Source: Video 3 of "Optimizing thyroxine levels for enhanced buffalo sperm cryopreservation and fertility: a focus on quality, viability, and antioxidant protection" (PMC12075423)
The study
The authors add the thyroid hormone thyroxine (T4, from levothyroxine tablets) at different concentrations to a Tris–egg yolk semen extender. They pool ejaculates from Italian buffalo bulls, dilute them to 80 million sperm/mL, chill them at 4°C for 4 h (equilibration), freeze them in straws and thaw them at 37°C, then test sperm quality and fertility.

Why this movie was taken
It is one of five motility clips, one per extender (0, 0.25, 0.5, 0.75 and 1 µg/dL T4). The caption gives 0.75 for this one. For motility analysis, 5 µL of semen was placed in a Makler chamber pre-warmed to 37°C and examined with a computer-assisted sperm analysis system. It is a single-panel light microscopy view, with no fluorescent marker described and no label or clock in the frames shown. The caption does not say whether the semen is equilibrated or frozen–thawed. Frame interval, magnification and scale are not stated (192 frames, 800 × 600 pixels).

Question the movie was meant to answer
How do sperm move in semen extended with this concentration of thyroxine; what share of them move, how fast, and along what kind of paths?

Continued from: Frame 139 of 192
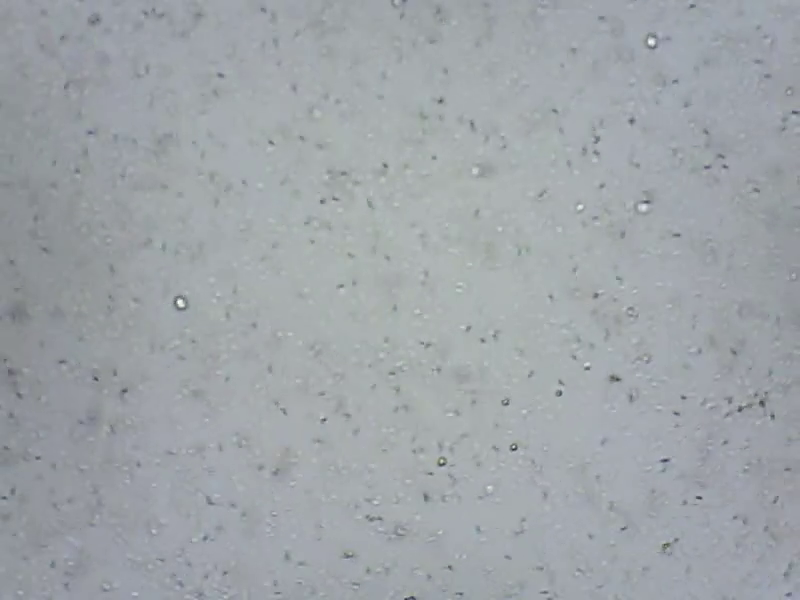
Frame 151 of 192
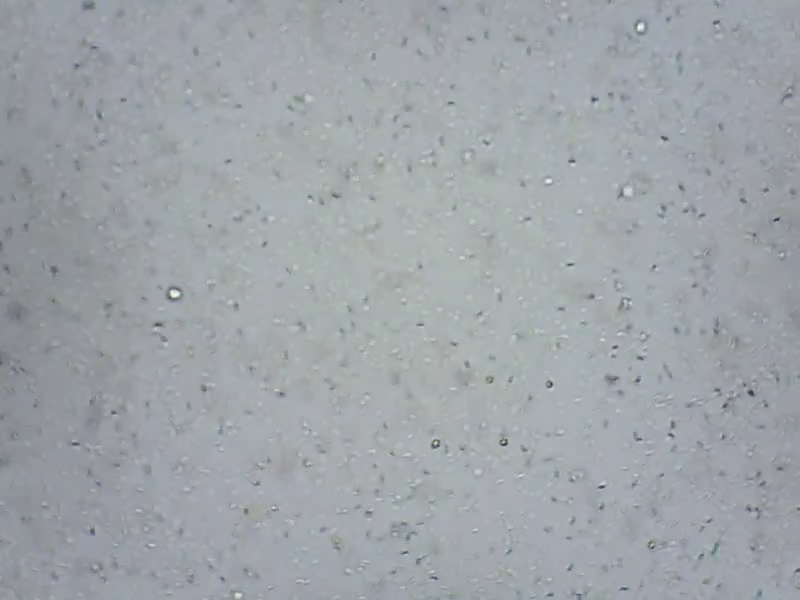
The sperm keep beating vigorously: most heads still cannot be matched across short gaps, while round passive bodies drift the same general way on traceable paths. Flagellar ATP supply shows no visible failure.

The slanting group near the edge keeps travelling with the drift as a unit. Its dark spot, a small body touching the spot, a head-sized fleck to one side and the row on the other side all keep their relative places, while free sperm change around them. The attached cells therefore probably contribute no net propulsion, although weak tail beating would be too fine to see here.

The dark clump barely shifts, so it is probably loosely held to the glass. A dark, head-sized body, probably the one I followed earlier, also nearly stops while its droplet-like neighbour drifts on. It could be an immotile sperm settling in slow fluid or sticking to the glass, but may be debris. The motile share remains unresolved.

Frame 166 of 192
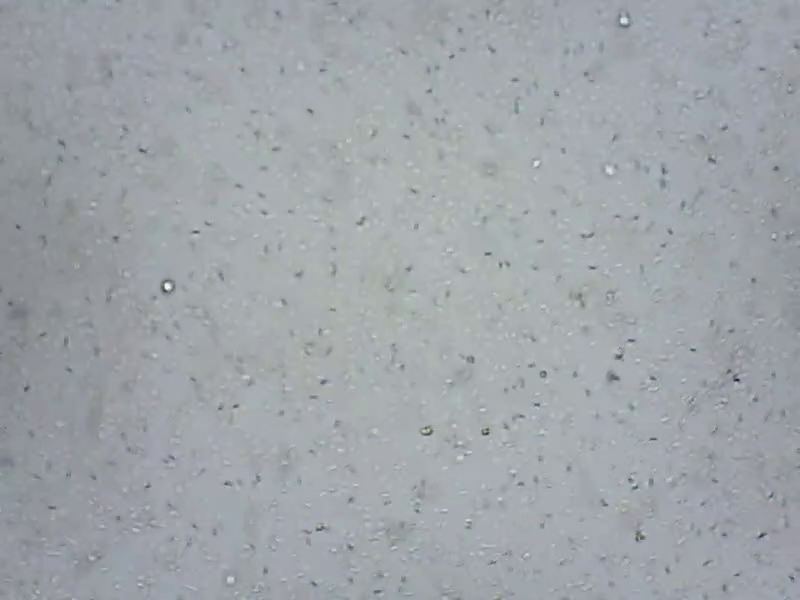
The sperm keep beating vigorously, with heads rearranging across short gaps while round bodies creep along continuous paths. Nothing suggests the flagella are running short of ATP over this stretch.

The slanting row near the edge loses contrast and is only a faint line by the end, but the group has not broken up. Its dark spot, the small body touching it and the fleck at its side stay together as all drift on. Cells at one end have more likely tilted or left focus as the group turns in depth than swum away, though loss of some cannot be excluded. None shows propulsion of its own.

The clump again barely moves. Past it, one pair of small round bodies spreads while another nearby pair closes, so fluid speed differs locally, through depth or flagellar stirring. The motile share and path shapes remain unresolved.

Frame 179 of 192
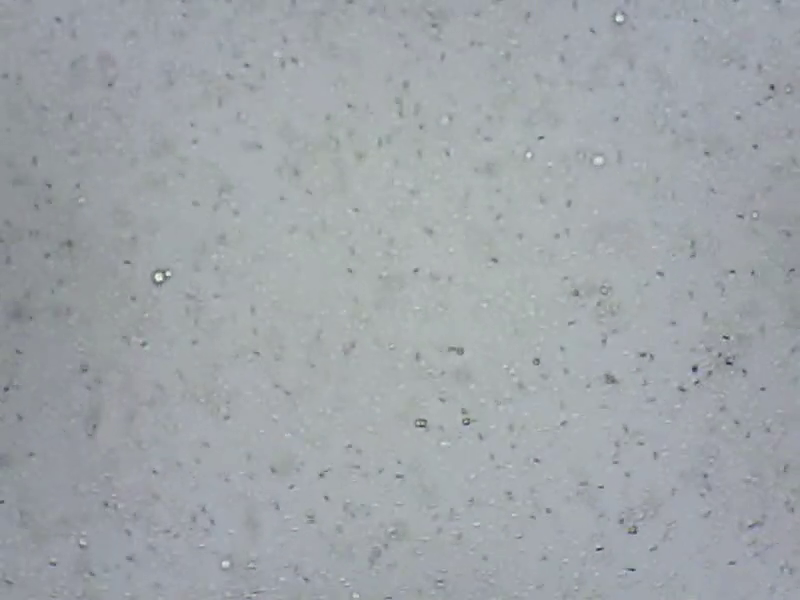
The sperm keep beating vigorously while the attached group near the edge drifts on among them. The row beside the persistent dark spot, faint at first, becomes distinct again on the same side and in much the same arrangement, and the body touching the spot and the fleck at its side never left. The same attached cells coming back into focus explain this more simply than new sperm lining up. They could be joined by their heads, or stuck to a faint strand or debris; the view cannot tell which.

The small round body, long hidden, re-emerges from its larger partner late on, which again argues against fusion. Having hidden and reappeared beside the same partner twice, it may be loosely bound and tumbling with it, rather than simply sliding past in another layer as I proposed.

The clump stays almost still while two compact dark bodies converge, mostly early, as uneven flow could produce. The motile share and path shapes remain unresolved.

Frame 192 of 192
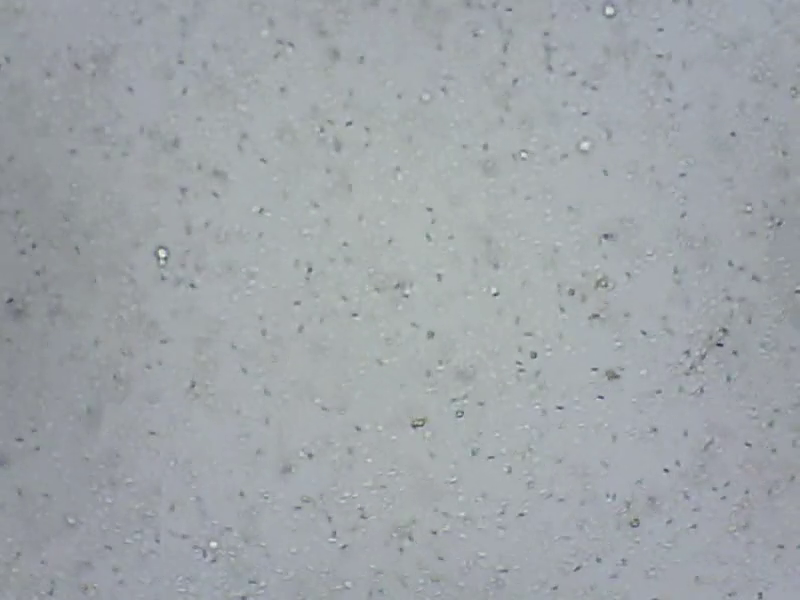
The sperm are still beating vigorously as the clip ends: nearly three in five dark heads have no counterpart within a head's length one frame later, as at the start, while passive bodies creep along the drift. Their flagella show no visible failure over this short recording.

The smaller round body slips back into the outline of its larger partner midway, then comes out on another side and stays against it. This strengthens the idea of a loosely bound pair tumbling in the flow, although close passage at different depths remains possible.

Beside the persistent dark spot, the attached flecks keep their places and the row ends steeper, so the group is turning as it drifts; passing sperm briefly add to its outline. The clump barely moves while droplets elsewhere travel several times farther, so fluid speed still differs locally.

The clip therefore supports widespread active swimming beside a minority that only drifts: about three in ten head signals can be followed for five frames or more, mostly along the flow. It gives no exact motile share, speed or path shape, and any thyroxine effect needs comparison with the other extenders.

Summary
Buffalo sperm swim when dynein slides the flagellum's microtubules, using ATP from mitochondria and glycolysis; the bending wave pushes the head forward. Hundreds of mostly single sperm fill the extender at frame 1, with no common heading. From frame 12 to frame 192 nearly three in five dark heads have no counterpart within a head's length one frame later, while passive bodies follow traceable paths. Many sperm are evidently swimming, and this fraction does not fall during the clip. About three in ten head signals can be followed for five frames or more and mostly slide along the flow; these are probably immotile or weakly beating sperm, with some droplets.

The extender also drifts. The crystal-like body turns as it is carried along, passes upright by frame 92 and is gone by frame 139, while a dark clump creeps much less, in fits. Unequal drift fits fluid layers moving at different speeds, perhaps with added flagellar stirring. A small round body beside a larger one is separate at frame 92, hidden at frame 139, and on its other side at frame 192, so lasting fusion is unlikely. Near one edge a group of sperm-sized flecks around a dark spot drifts and turns together from about frame 81 onward. The frames carry no clock, so times are frame numbers only.

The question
The movie answers it only partly. Many sperm in this extender swim actively: most heads cannot be matched even between consecutive frames, while droplets and the clump stay traceable (compare frames 40, 92, 139 and 192). Drift alone cannot explain that, although rolling heads and low contrast add flicker.

A sizeable minority drifts without swimming off, but an exact motile share cannot be given, because flicker hides some slow cells and fast cells cannot be followed. Speed needs a frame interval and scale, and no swimmer's path was resolved. In the companion clips, the share of heads with no counterpart one frame later is lower: about 12% without thyroxine, 17% at 0.25, 27% at 0.5 and 34% at 1 µg/dL, against 59% here. That order would fit livelier sperm at this dose, but each is a single clip, and crowding, contrast and possibly frame interval differ, so it does not prove a thyroxine effect.

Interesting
1. Sperm-sized flecks stay in place around a drifting dark spot (frames 87–192), and one swings by about 90 degrees around it as the row steepens. They are probably sperm stuck together or to a strand of mucus or yolk. Egg yolk in the medium can induce head-to-head agglutination in mammalian sperm (PMC7463926). I am fairly sure they are attached, but unsure of what holds them or whether they are alive. Higher magnification, a viability stain, and a mucin or lipid stain would test this.

2. The crystal-like body swings partly back as it turns (frames 22, 40, 61, 106), and neighbouring droplets separate and converge unevenly. Swimming sperm may stir the extender, which could help mix nutrients. My confidence is low to moderate, because unsteady flow would look similar. Beads in a sealed chamber with live, immobilised or diluted sperm would separate the two.

3. The small round body hides and reappears beside the same partner (frames 70–192). They may be loosely bound yolk droplets, perhaps bridged by lipoprotein. My confidence is low, as crossing at different depths remains possible. Depth-resolved imaging with a lipid dye, in extender without sperm, would show whether they touch.

